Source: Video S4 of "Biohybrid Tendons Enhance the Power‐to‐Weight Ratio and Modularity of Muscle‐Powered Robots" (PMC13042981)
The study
The authors engineer strips of skeletal muscle from mouse C2C12 myoblasts in a fibrin/Matrigel gel, bond a synthetic PVA:PAA hydrogel tendon with polyurethane backing to each end, mount the unit on the pins of a flexure skeleton, and test how it performs as an actuator.

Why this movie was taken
It belongs to the endurance tests. The cells express the light-sensitive channel ChR2[H134R], so 470 nm blue light triggers contraction; blue colour in the frames is this stimulation light, not a fluorescent marker. The unit, pre-stretched to a "taut" state, was stimulated continuously at 4 Hz (20% duty cycle, 50 ms pulses) for 30 min in a temperature-controlled chamber. Filmed by phone through a stereoscope under overhead light. The paper examined 0, 15 and 30 min; how the movie is divided among these is unsure, and no clock or scale bar is visible in the two frames seen. Skeleton pins are about 1 mm in diameter.

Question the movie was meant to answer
How do the unit's movement and the muscle–tendon junction behave during prolonged repeated stimulation?

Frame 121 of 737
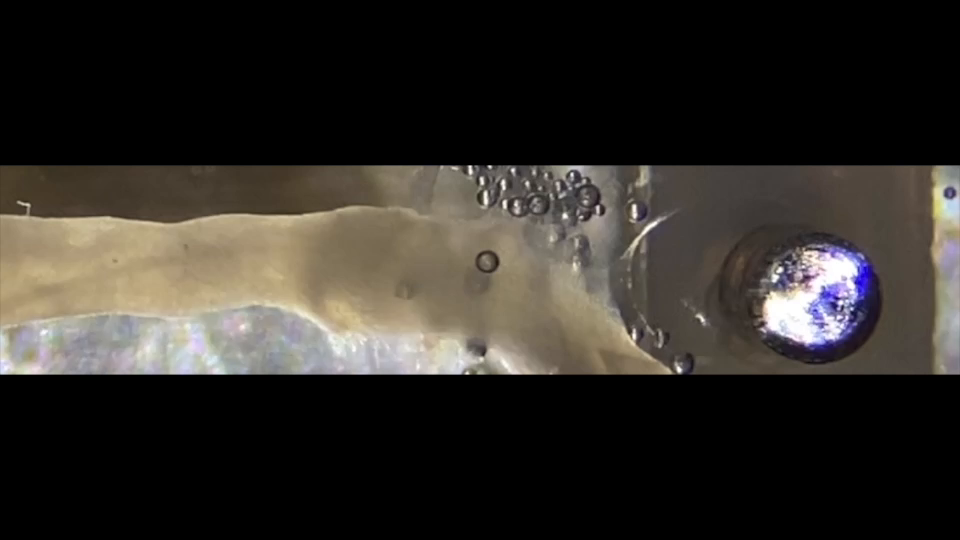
This is an engineered muscle–tendon unit: the tan strip is C2C12-derived skeletal muscle in a fibrin/Matrigel matrix, and its broadened end meets a translucent synthetic hydrogel tendon anchored at the metal pin. In such tissue, myoblasts fuse into multinucleated myotubes. Blue light opens ChR2, cations enter and depolarise the membrane, and the sarcoplasmic reticulum releases calcium so that myosin pulls on actin. The myotubes' force passes through adhesions and matrix to the bonded hydrogel, then to the pin and flexure. At 4 Hz, each 50 ms pulse leaves 200 ms for calcium to be pumped back; if relaxation is incomplete, twitches partly fuse onto a raised baseline. Thirty minutes of this tests two weak points: the myotubes, which may tire as ATP supply, calcium release or ChR2 current declines, and the junction, where soft tissue meets a different material under cyclic load and could peel or creep.

The title card before this clip marks it as time zero of the 4 Hz test. The muscle is continuous into its flared end, with no obvious tear or gap at the visible part of the junction, so the force path looks intact. No stimulation light floods the tissue, so ChR2 is probably closed and the muscle is probably resting at its pre-stretched length. The blue glints on the metal pin do not show that the tissue is being stimulated. A single frame cannot show whether it is contracting or relaxed.

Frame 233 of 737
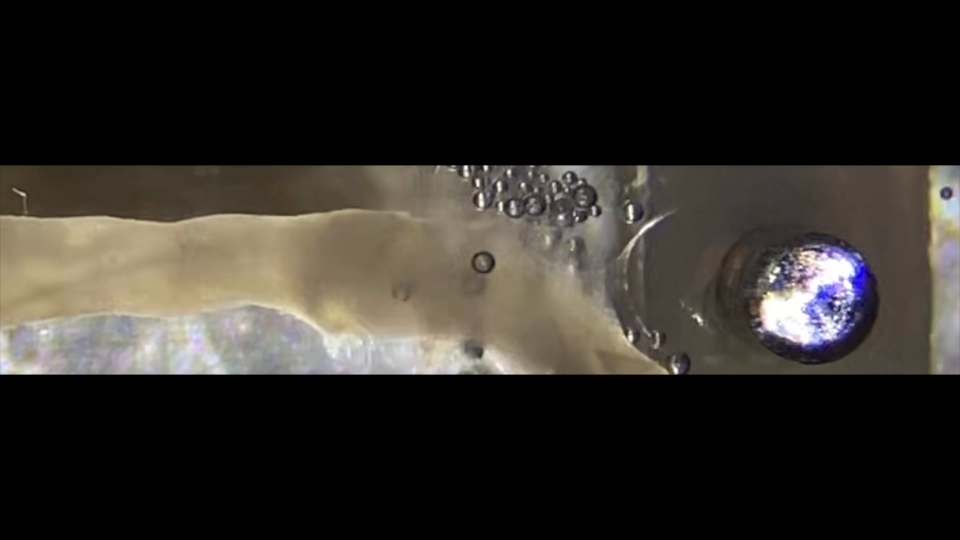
The myotubes begin to twitch: the muscle lies still and unlit for about half a second, then the first pulse floods it and it shortens, as it does after every later pulse at about 4 Hz. Its wavy upper edge flattens, and the tendon, pin and skeleton edge are drawn toward it, peaking within about 0.1 s of the flash. The pin's stroke is about 8% of its diameter (roughly 0.08 mm). Elastic recoil of the flexure and pre-stretched tissue probably helps re-lengthen the muscle.

Relaxation is nearly complete after the first twitch but not after later ones: between pulses, including here, the pin stays about 2% of its diameter on the muscle side of its unstimulated position, while the background does not move. Calcium is probably not fully cleared in 200 ms, leaving a small residual tension, although slight settling of the tissue could add to it. The stroke shows no decline over these few seconds.

The hydrogel beside the pin moves with the pin, but the shoulder of the muscle end travels over one and a half times as far, about 0.13 mm. The difference is taken up along the flared end and the hydrogel's edge. It recovers each cycle, so it is probably elastic stretch in series with the myotubes rather than slip. No gap or peeling shows.

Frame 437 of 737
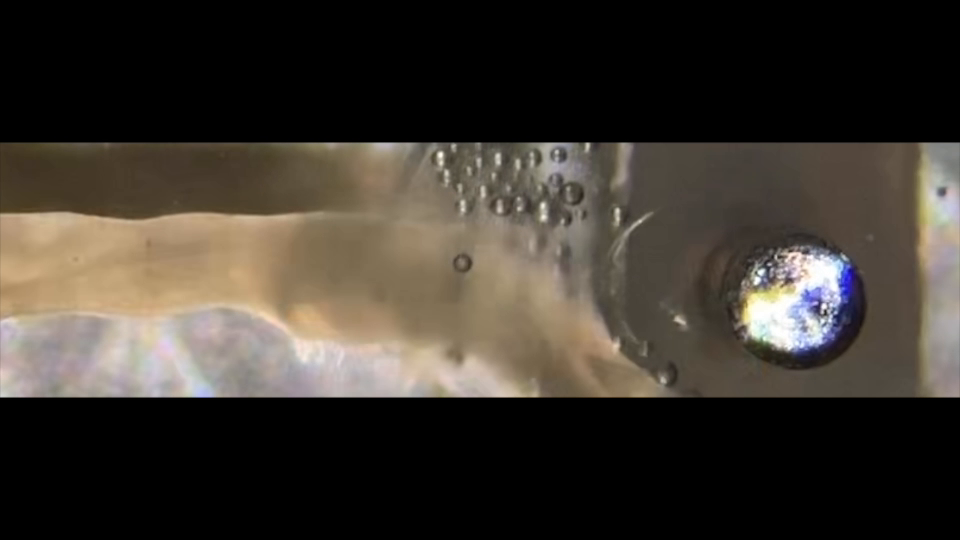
The myotubes still answer the light, but the twitch has shrunk greatly. A title card marks this clip as 15 minutes. Each pulse still draws the muscle end, hydrogel, pin and skeleton edge toward the muscle, but the pin moves by only about 1% of its diameter (roughly 0.01 mm) and the muscle end by under 2%, against about 8% and 13% at time zero. Because several successive twitches show the same small stroke, a missed peak does not explain the decline. Fatigue fits: less calcium release, slower ATP supply or weaker ChR2 current. None of these is reported here.

Partly fused twitches on a higher resting tension could also shrink the stroke. The muscle's upper edge is smoother between pulses than it was at first, but the camera view has changed between clips, so the pin's resting position cannot be compared.

The junction keeps its shape. Allowing for about 3% greater magnification, the spacing from the muscle's shoulder to the pin matches the unstimulated unit within about 1%. The muscle end also still moves farther than the pin in each twitch, and both return together. Peeling or creep is therefore an unlikely cause of the reduced stroke; the muscle end itself moves far less than before.

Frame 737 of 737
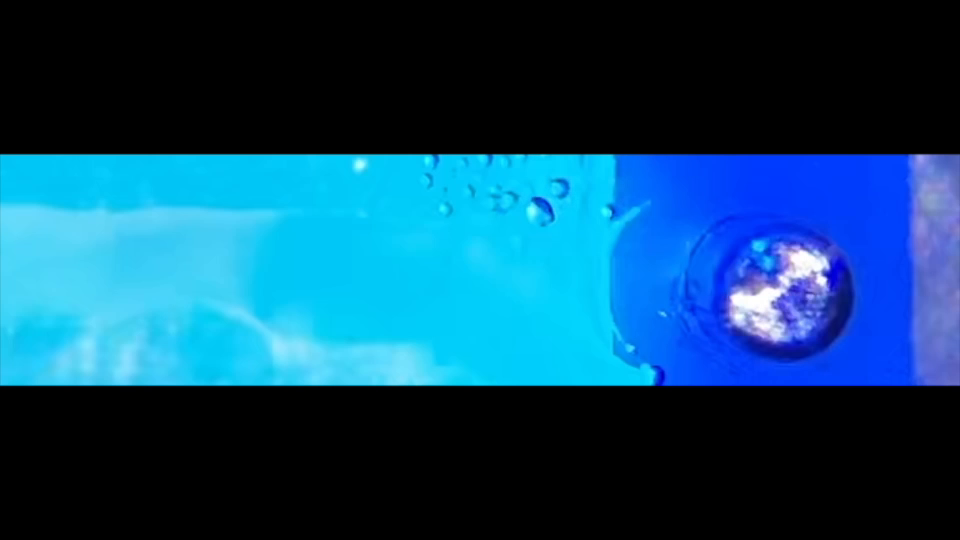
The myotubes are lit by a pulse at the end of the test, a clip marked as 30 minutes, but they now move the skeleton by almost nothing. Pulses keep flooding the tissue at about 4 Hz, yet over sixteen cycles the pin's pulse-linked movement stays below about 0.3% of its diameter (under 0.004 mm). The muscle end shows at most a trace, about 0.2%. Measurement over many cycles makes a missed brief peak unlikely. The decline from about 8% through 1% fits progressive fatigue, probably from weaker calcium release, limited ATP supply or ChR2 desensitisation. A sustained, fused contraction remains an alternative, since resting tension cannot be read here. Trace movement does not prove that the muscle produces no force.

The muscle remains continuous into its flared end, with no visible tear or gap at the junction, and the muscle end has itself nearly stopped moving. Slippage at the bond would instead leave a moving muscle beside a still pin, so failure of the bond is unlikely to explain the lost stroke. The muscle's shoulder looks farther from the pin, but all spacings have grown together by about 5%, so this is magnification rather than creep. The rim beside the pin is not new damage either: it was visible at time zero, and it opened again late in the 15-minute clip as the whole view, background included, slid.

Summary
Light-gated ChR2 depolarises the C2C12 myotubes, calcium released inside them drives actin–myosin shortening, and the bonded hydrogel carries that force to the pin and flexure. Title cards mark three clips of the 4 Hz test: 0 min (frames 121–243), 15 min (365–493) and 30 min (615–737).

At time zero the unit is still and unlit for about half a second, until pulses begin near frame 137. It then twitches with every pulse, moving the pin by about 8% of its diameter (0.08 mm) and the muscle's shoulder by about 0.13 mm. After the first twitches it no longer returns fully between pulses. At 15 min the pin's stroke is about 1% (0.01 mm). At 30 min it is below about 0.3%, at the limit of detection, although pulses continue. The muscle stays continuous into its flared end, with no visible tear at the junction. The slide late in the 15-minute clip, from about frame 443, is a change of view, because the background moves too.

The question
The movie largely answers this. The unit's stroke falls by more than 80% in 15 min and by more than 95% in 30 min, while stimulation continues. This fits fatigue, but lost stroke is not a direct reading of lost force, and resting tension cannot be compared across clips because the view changes.

The visible junction shows no tear, gap or peeling at any time. After allowing for magnification, the spacing from muscle shoulder to pin stays within about 1% for 30 min, so no creep of that size is seen. Damage below the surface and the opposite junction cannot be judged.

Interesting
First, the stroke nearly vanished while the junction kept its shape, and the muscle end lost its motion along with the pin. This suggests that the myotubes or their light response weaken before the bond does. Confidence is fairly high for the location, low for the mechanism. In whole mouse muscle, optical stimulation tired the tissue faster than nerve stimulation in one study (PMC4633712) but no faster than direct electrical stimulation in another (PMC4475236). Comparing optical with electrical stimulation, then repeating both after rest, would help separate ChR2 desensitisation from contractile fatigue; calcium imaging and force recording would test for fused contraction.

Second, at time zero the pin settles between pulses about 2% of its diameter closer to the muscle than before stimulation. Incomplete relaxation at 4 Hz probably leaves residual tension: in the paper's frequency movie (Video S2), the pin returns almost to its start between pulses at 1 and 2 Hz but not at 4 Hz. Confidence is moderate, since slow settling could contribute. Force traces with a return to rest would test it.

Third, at time zero the muscle's shoulder travels over one and a half times as far as the pin, with the difference taken up reversibly along the flared end and hydrogel edge. This series compliance probably costs the actuator stroke at each twitch. Confidence is moderate, because surface features stand in for the tissue. Fiducial beads across the junction, with stiffer or softer hydrogels, would test it.

